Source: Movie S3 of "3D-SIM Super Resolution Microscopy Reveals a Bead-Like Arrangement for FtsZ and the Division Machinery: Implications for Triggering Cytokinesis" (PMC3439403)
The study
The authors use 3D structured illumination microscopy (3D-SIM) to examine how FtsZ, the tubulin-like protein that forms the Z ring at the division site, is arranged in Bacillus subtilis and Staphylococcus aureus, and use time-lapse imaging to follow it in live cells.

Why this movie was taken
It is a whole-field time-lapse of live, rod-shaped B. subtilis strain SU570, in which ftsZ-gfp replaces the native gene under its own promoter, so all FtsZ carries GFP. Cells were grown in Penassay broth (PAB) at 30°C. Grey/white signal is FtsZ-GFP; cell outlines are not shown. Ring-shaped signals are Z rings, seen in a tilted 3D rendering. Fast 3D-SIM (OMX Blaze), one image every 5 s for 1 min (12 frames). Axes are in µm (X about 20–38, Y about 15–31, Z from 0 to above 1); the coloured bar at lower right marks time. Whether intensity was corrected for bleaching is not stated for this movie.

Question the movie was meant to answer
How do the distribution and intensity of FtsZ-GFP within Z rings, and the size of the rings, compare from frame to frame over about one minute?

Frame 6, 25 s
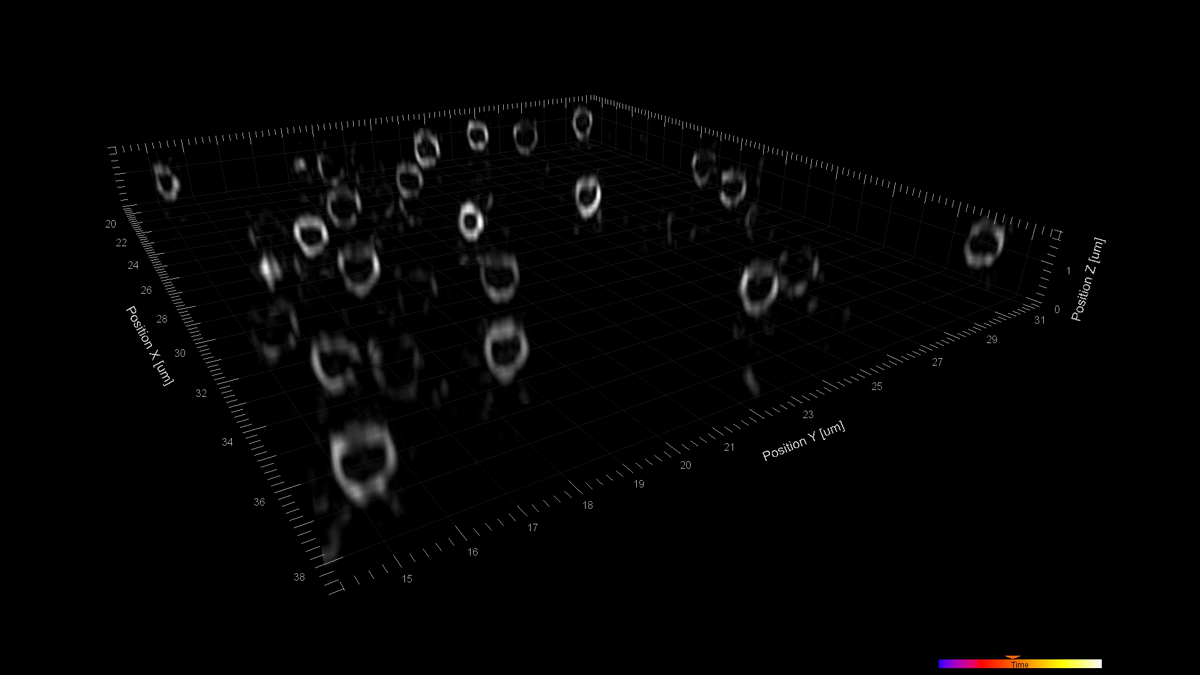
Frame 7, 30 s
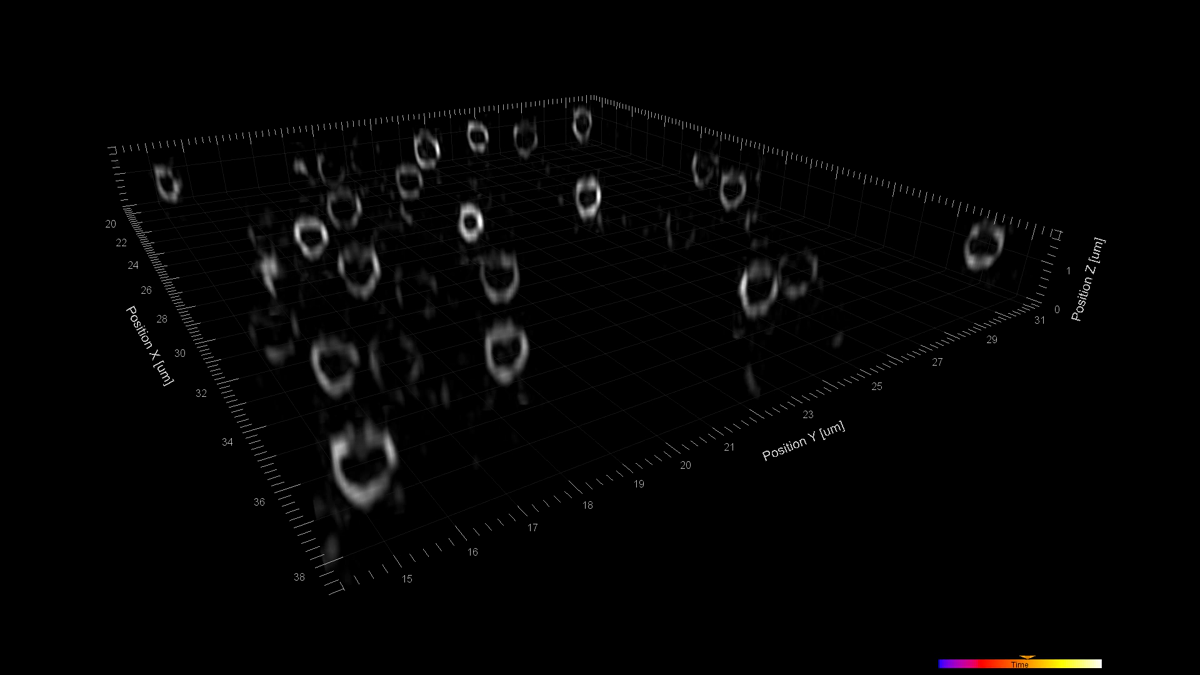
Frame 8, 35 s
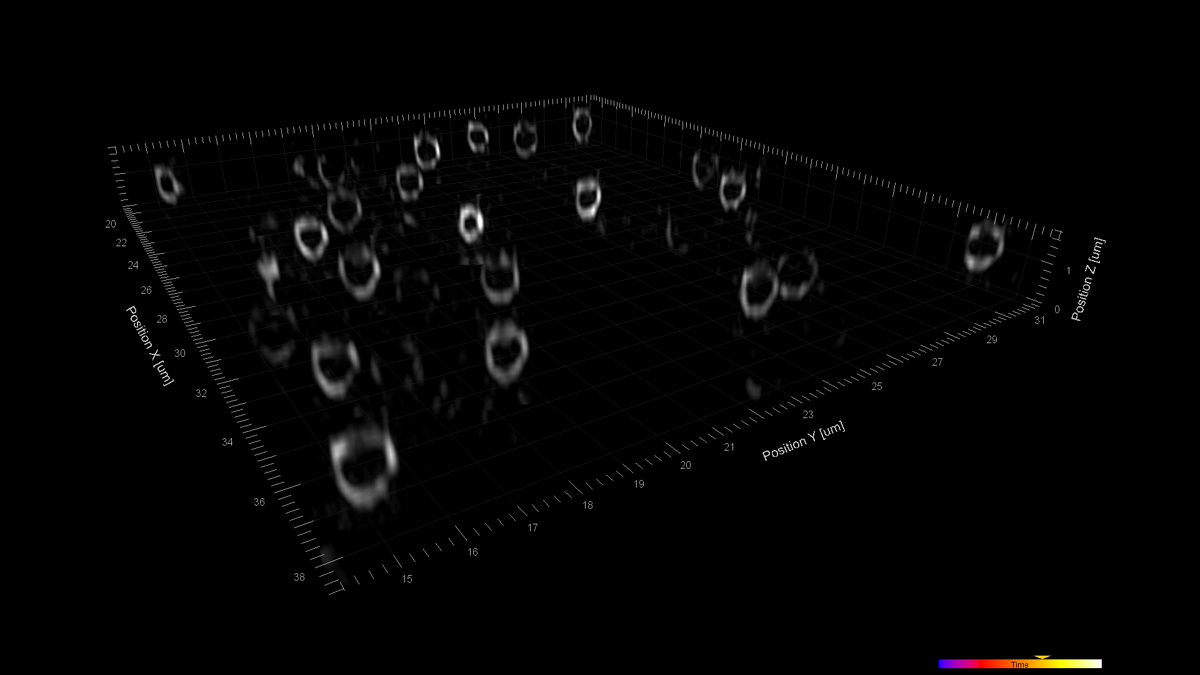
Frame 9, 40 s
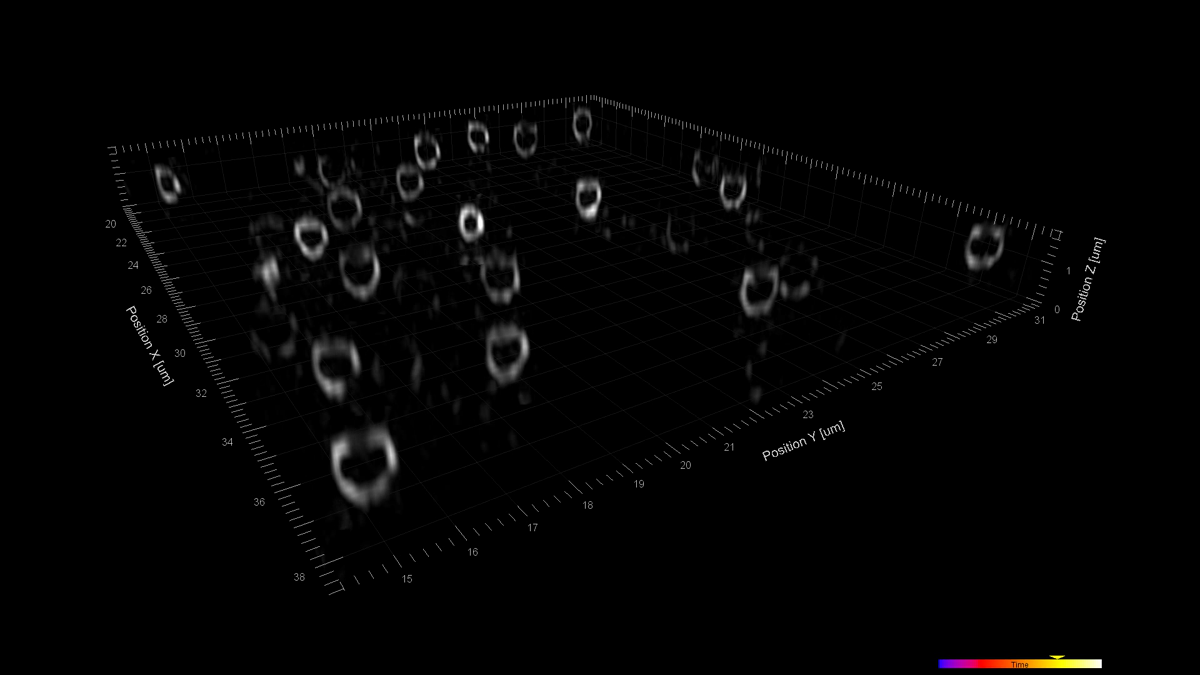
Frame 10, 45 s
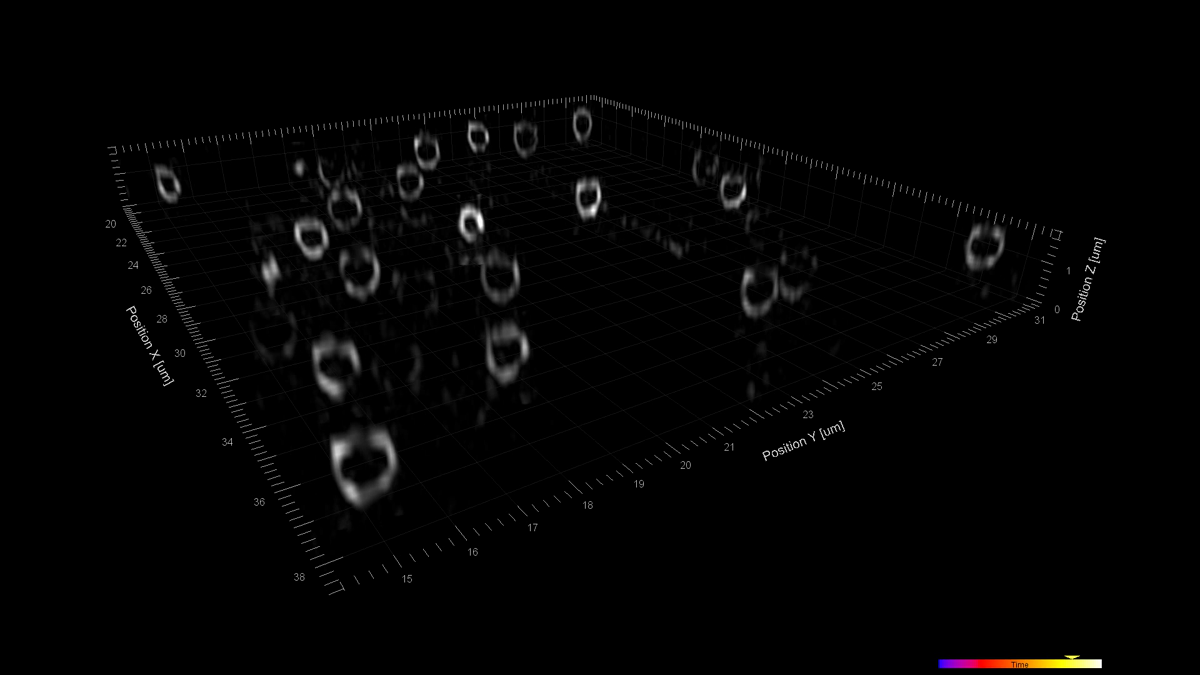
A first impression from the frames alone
A dense FtsZ arc appears to travel one way around a ring and leaves a gap behind it. Seen: the dense arc sits on the left flank at 25 s, in the lower left and base by 40–45 s, and on the base by 50 s. At 55 s the lower left flank it had occupied is open. My earlier estimate was about 120° in 30 s, or roughly 30 nm/s if the ring is 0.9 µm across. That is close to treadmilling speeds reported for B. subtilis FtsZ. Established: FtsZ filaments treadmill around the division site, and a GTP-bound front with a shedding rear would carry a patch and leave depletion behind it. Inference: if the motion is real, this patch is larger than a single filament, so it may be a cluster of filaments moving together in one direction. That would be more coordinated than independent exchange at scattered sites. At 5 s sampling, gain at one site and loss at the next would look the same, and the very bright upper left arc at 55 s does not fit simple onward travel.

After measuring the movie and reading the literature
A bright arc seems to circle one ring
In one bacterial division ring the brightest stretch of FtsZ shifts about 100 degrees in half a minute, but the shift is no bigger than random flicker would give in one ring, and circling FtsZ filaments are already well known.

The tests that would show travel (fixed cells, PC190723, 1 s sampling, raw stacks) cannot be run on these files, and the tests that could be run do not support it.

The Z ring is built from short FtsZ filaments that treadmill around the division site. The first reader saw a dense arc slide down the left of one ring, leaving a gap, and proposed a cluster of filaments travelling together.

The appearance is there, in that one ring. The brightest sector is on the left flank until 25-30 s, then at 220, 240, 250 and 270° by 50 s; the last four positions keep their order in 9 of 9 drift and fit variants. The gap at 55 s is also there, and shifting the image does not reproduce it, although the field jumps vertically at that step.

As transport it is mixed. The arc waits, jumps 70°, then creeps. The upper left does not dim while the base brightens, though a bin at 195° does fall as those ahead rise. Ring signal climbs 64% from 20 to 45 s while 8 of 10 other rings fade, but this largely restores an earlier loss. The gap opens in a single 5 s step, with a bright rebound at the upper left. Local gain and loss explains this at least as well as travel; neither mechanism was tested.

Statistically the ring is ordinary. Flicker surrogates give as good a track with p = 0.16-0.50, and there is no significant direction. Following the brightest spot gives a long one-way journey in 14 of 14 rings and every surrogate. A moving patch of 2 SD would be found only 38% of the time, so coherent motion is unproven, not disproved.

Pooling 14 rings gives a faint hint of shifts either way, with fitted speeds in the pooled fit and the three lowest modes of 2.5-4.6° per second, or 20-36 nm/s for a 0.9 µm ring by inference. Individually only 1 of 14 rings passes the corrected line test; plain relaxation fits as well or better; S4 and S5 do not show the hint; and the tests were post hoc.

The source paper plots redistribution, one region losing signal while another gains (Figure 4C), but the passages read give no direction or speed. Treadmilling at a median of 27-28 nm/s, with motile aggregates and drug arrest, has since been measured in upright B. subtilis. Nothing is established here beyond that. Verdict: the change of place is in the pixels; its cause cannot be told, and travel, if real, would be a known phenomenon.

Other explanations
(1) One patch or filament cluster moving one way, as the first reader proposed (about 19%). For: angular order over frames 8-11 in 9 of 9 variants; rear bin at 195° falls as the bins ahead rise; about 20° per 5 s is roughly 30 nm/s if the ring is 0.9 µm across (the paper's typical size, not measured here), close to the published median of 27-28 nm/s. Against: single-ring p = 0.16-0.55; uneven steps; signal not conserved; gap only in the last step; rebound at 55 s. The missing tests are fixed and drug-treated cells and 1 s sampling.
(2) Imaging artefact: focal jitter, axial resolution of 280 nm against 118 nm lateral, SIM reconstruction noise, rendering (about 14%). For: field-wide vertical jumps at frames 5-6 and 11-12 bracket the event. Against: drift correction keeps the order; a 3 px shift does not create the gap; a bright sector losing at least 45% in one step occurred in 5 ring-steps of 154, and at 50-55 s in 1 of 14 rings, this one. That count speaks against a field-wide cause but not against a local reconstruction fault.
(3) Passive rotation of cell or ring (about 2%): the rest of the pattern does not turn with the arc; the authors argue against rotation in their S. aureus section.

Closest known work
Nearest: PMC8079713 (opened). FtsZ-GFP at the native locus of B. subtilis, vertical cells, 1 frame/s, angle-time kymographs; treadmilling median 19 nm/s in nascent and 27-28 nm/s in mature/constricting rings; colliding filaments aggregate and motile aggregates are marked; PC190723 stops motion. Same: organism, type of fusion, motion around the ring, speed range. Different: 1 s sampling, ring in the focal plane, drug control. It cites the source paper. What is left as new here: nothing established; only an unproven possibility of a large coherent arc in one ring.
PMC11473364 (opened): treadmilling filaments order into nematic rings with polar bands, high local but low global polarity; bears on local co-moving clusters.
PMC10994842 (opened): PBP2B moves asynchronously with FtsZ treadmilling in B. subtilis.
PMC6386697 (abstract only): bidirectional treadmilling of FtsZ filaments/bundles.
PMC5485650 and PMC5851775 (2017 treadmilling papers, cited): could not be opened.

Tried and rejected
Greedy brightest-spot tracking: rejected, since 14 of 14 rings and 200 of 200 surrogates give a long one-way track. Pooled line test: the first null gave a Fisher sum of 62.5 on 28 df but ignored unequal variance around the ring; the corrected null gave p = 0.015, with 1 of 14 rings below 0.05. Pooled correlation excess looked overwhelming against a separable null but weakened once lifetimes could differ by scale. S4 and S5 alone did not show it (±40° after 10 s: 0.014 against 0.075 in the main movie). Image displacement as cause of the gap: rejected. My earlier statement that the left flank does not dim was too broad: one 30° bin does.

